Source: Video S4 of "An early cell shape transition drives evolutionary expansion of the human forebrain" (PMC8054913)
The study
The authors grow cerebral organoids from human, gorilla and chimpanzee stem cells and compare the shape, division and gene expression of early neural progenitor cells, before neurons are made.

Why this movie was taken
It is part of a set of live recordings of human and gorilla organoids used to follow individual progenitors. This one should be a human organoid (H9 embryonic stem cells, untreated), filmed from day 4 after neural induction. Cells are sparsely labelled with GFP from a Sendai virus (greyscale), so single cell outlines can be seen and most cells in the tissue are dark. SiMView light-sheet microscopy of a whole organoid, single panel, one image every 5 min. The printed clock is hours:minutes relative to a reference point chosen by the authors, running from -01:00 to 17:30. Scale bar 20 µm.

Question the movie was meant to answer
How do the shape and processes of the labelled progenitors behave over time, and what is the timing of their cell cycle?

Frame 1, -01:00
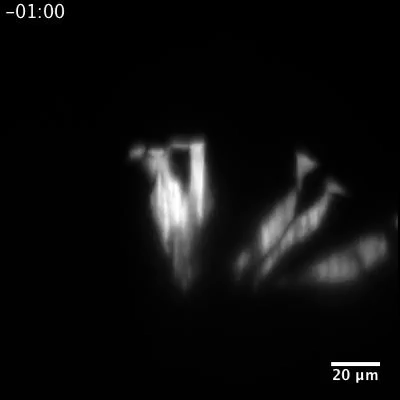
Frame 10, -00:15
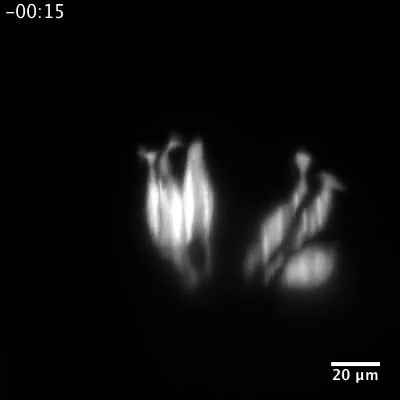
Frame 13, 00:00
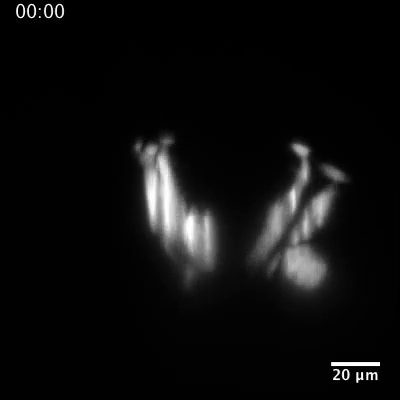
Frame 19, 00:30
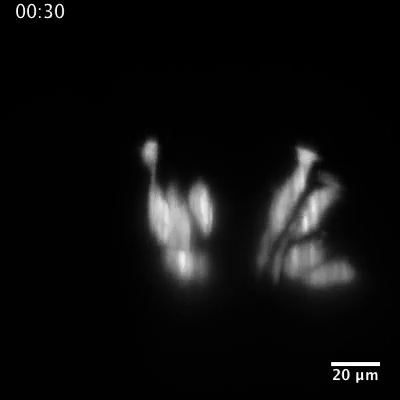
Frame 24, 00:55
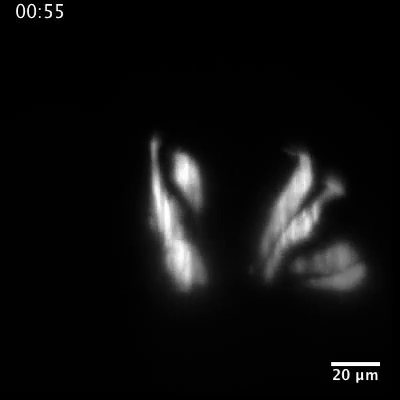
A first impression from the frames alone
The daughter lands back on its mother's basal site after the mother's process had visibly gone. Frames: the mother's broad end met the basal surface at -01:00, and her process was not visible from -00:05. The basal daughter advanced with a blunt front and spread a foot by 01:05-01:30 at nearly the same lateral position, within a few micrometres by 02:10. Inference: a random regrowing process would not have to return there, so the daughter may follow a hidden residual fibre, a matrix footprint left by the mother, or simply the vacated corridor between packed neighbours. This matters because apparent retraction and regrowth could be partly draining and refilling of a fibre.

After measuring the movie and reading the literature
Daughter cell lands only roughly where mother stood
After one human neural progenitor pulled in its outer process to divide, one daughter grew back to the outer surface but first touched about 6-9 micrometres to one side of the mother's foot, and among seven daughters seen in four films none was shown to touch down exactly on the mother's site, although two may have come close sideways.

The decisive tests (membrane label, laser cut, many divisions against neighbour spacing) cannot be run on these movies, so the cause of the landing site is untested. What can be tested is where the daughter landed.

A neuroepithelial cell spans the tissue from the lumen (below here) to the basal surface (above). The first reader saw one progenitor lose its basal process for mitosis and one daughter land back on the same spot.

The loss is real in this one cell. The mother's foot sits at x 194-200 for ten frames, thins to a spike at frame 11, and at frame 12 her upper edge is about 16 µm lower while neighbouring feet stay in place. Her column then holds about 3 grey levels with no clear peak. A dimmer thread would be missed. A nearby cell shows its foot thinning and moving inward over about 15 minutes.

The exact return is weaker than claimed. The daughter rises in the mother's column, veers left and first touches 6-9 µm from the mother's foot. It slides to within 3 µm by frame 39 and is 6 µm away again by frames 54-57. Its foot is about 15 µm wide, twice the mother's column, so overlap is nearly guaranteed. A second labelled cell left its foot at x about 165 just before, and the daughter covers both empty sites. Two results favour the reader: the ascent in the mother's column, and a bar beside her foot in frames 1-4 which, if hers, makes the match close.

In three other movies (three divisions, six daughters), five daughters were measured, at about 6-20 µm from the mother's foot; none first landed within 3 µm. The numbers are not drift-corrected. One of these, in mmc7, is only 2-5 µm off sideways, and the unmeasured sixth, in mmc4, looks close sideways by eye. So a weak bias is not excluded, but precise return is not seen.

The source paper marks this mother's process and its loss in Figure S3 and cites earlier work; I found no statement on landing position in Figures 3 and S3, the passages read, or mmc1.pdf. The earlier work, PMC5290330, reports full retraction in 40 of 40 human neuroepithelial cells and says the new process is often in a different position. It describes a kept, thinned fibre only in radial glia-like cells. Gut organoid work describes guidance by a basal tether.

Inference: a broad daughter regrows into available space near its birthplace. One ambiguous cell cannot show positional memory, and published work already reports frequent mismatch. Low interest.

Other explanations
1. Hidden residual fibre that refills (about 10%). For: thin spike at frame 11; a thread at about 1 grey level would be lost in 8-bit compressed video, and cell B's thread nearly disappears; ascent in the mother's column. Against: blunt front that veers off the column, no bead or foot left there in frames 12-20, and PMC5290330 argues against thinning from 3D confocal views of 40/40 human NE cells. Not excluded in this cell.
2. Matrix or membrane footprint (about 7%). For: specks persist at the mother's site in mmc5 and near it in mmc4. Against: the measured daughters there settle beside, not on, the specks. Untested in this movie.
3. Vacated corridor or other weak positional bias toward the mother's column (about 15%), shading into the main explanation. For: early ascent and the two possible near-returns. Against: the veer at landing.
4. Focus or plane change (about 3%). Against: right-group feet keep position over frames 11-13 while the mother rounds and divides.
Separate question: the bar in frames 1-4 was part of the mother's foot (about 35%), which would cut the offset to about 0-4 µm and is compatible with all of these.

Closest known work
PMC5290330 (opened; Subramanian 2017), nearest: human NE cells in tissue (40/40) and organoids (17/17) fully retract the basal process and daughters regrow it; the regrown position 'is often distinct from the original position of the retracting basal process in the parent cell' (its Fig. 3i, not viewed); growth cones argue against inflation of an existing fibre. Same: retraction, regrowth, and the question of position. Differs: blunt front here, and partial overlap with the old site. It also describes RG-like cells that keep a thinned, beaded fibre which thickens again, the reader's drain-and-refill idea in another cell type. Left as new: one time course of a landing foot, with no new principle.
PMC5702049 (opened; Carroll 2017): mouse intestinal organoids, basal tether can guide daughters and one can take the mother's original position. Different tissue; tether visible there.
PMC12324399 (opened; 2025 preprint): basal reinsertion of daughters and neighbour exchange in intestinal organoids and simulations.

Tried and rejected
Not run: drift-corrected landing of the second mmc4 daughter (call budget spent), and a nearest-neighbour chance test (most cells unlabelled, n too small). Rejected: drift as the cause of the offset. Search for a residual fibre in stretched frames 12-24: none seen, though cell B's faint thread is visible at gain 2.5 in frames 30-32. Right-group divisions as repeats: two mothers (feet about x 302 and 328) divide close together and a foot then appears between them at about x 305-331 by frame 57, so parentage cannot be assigned.

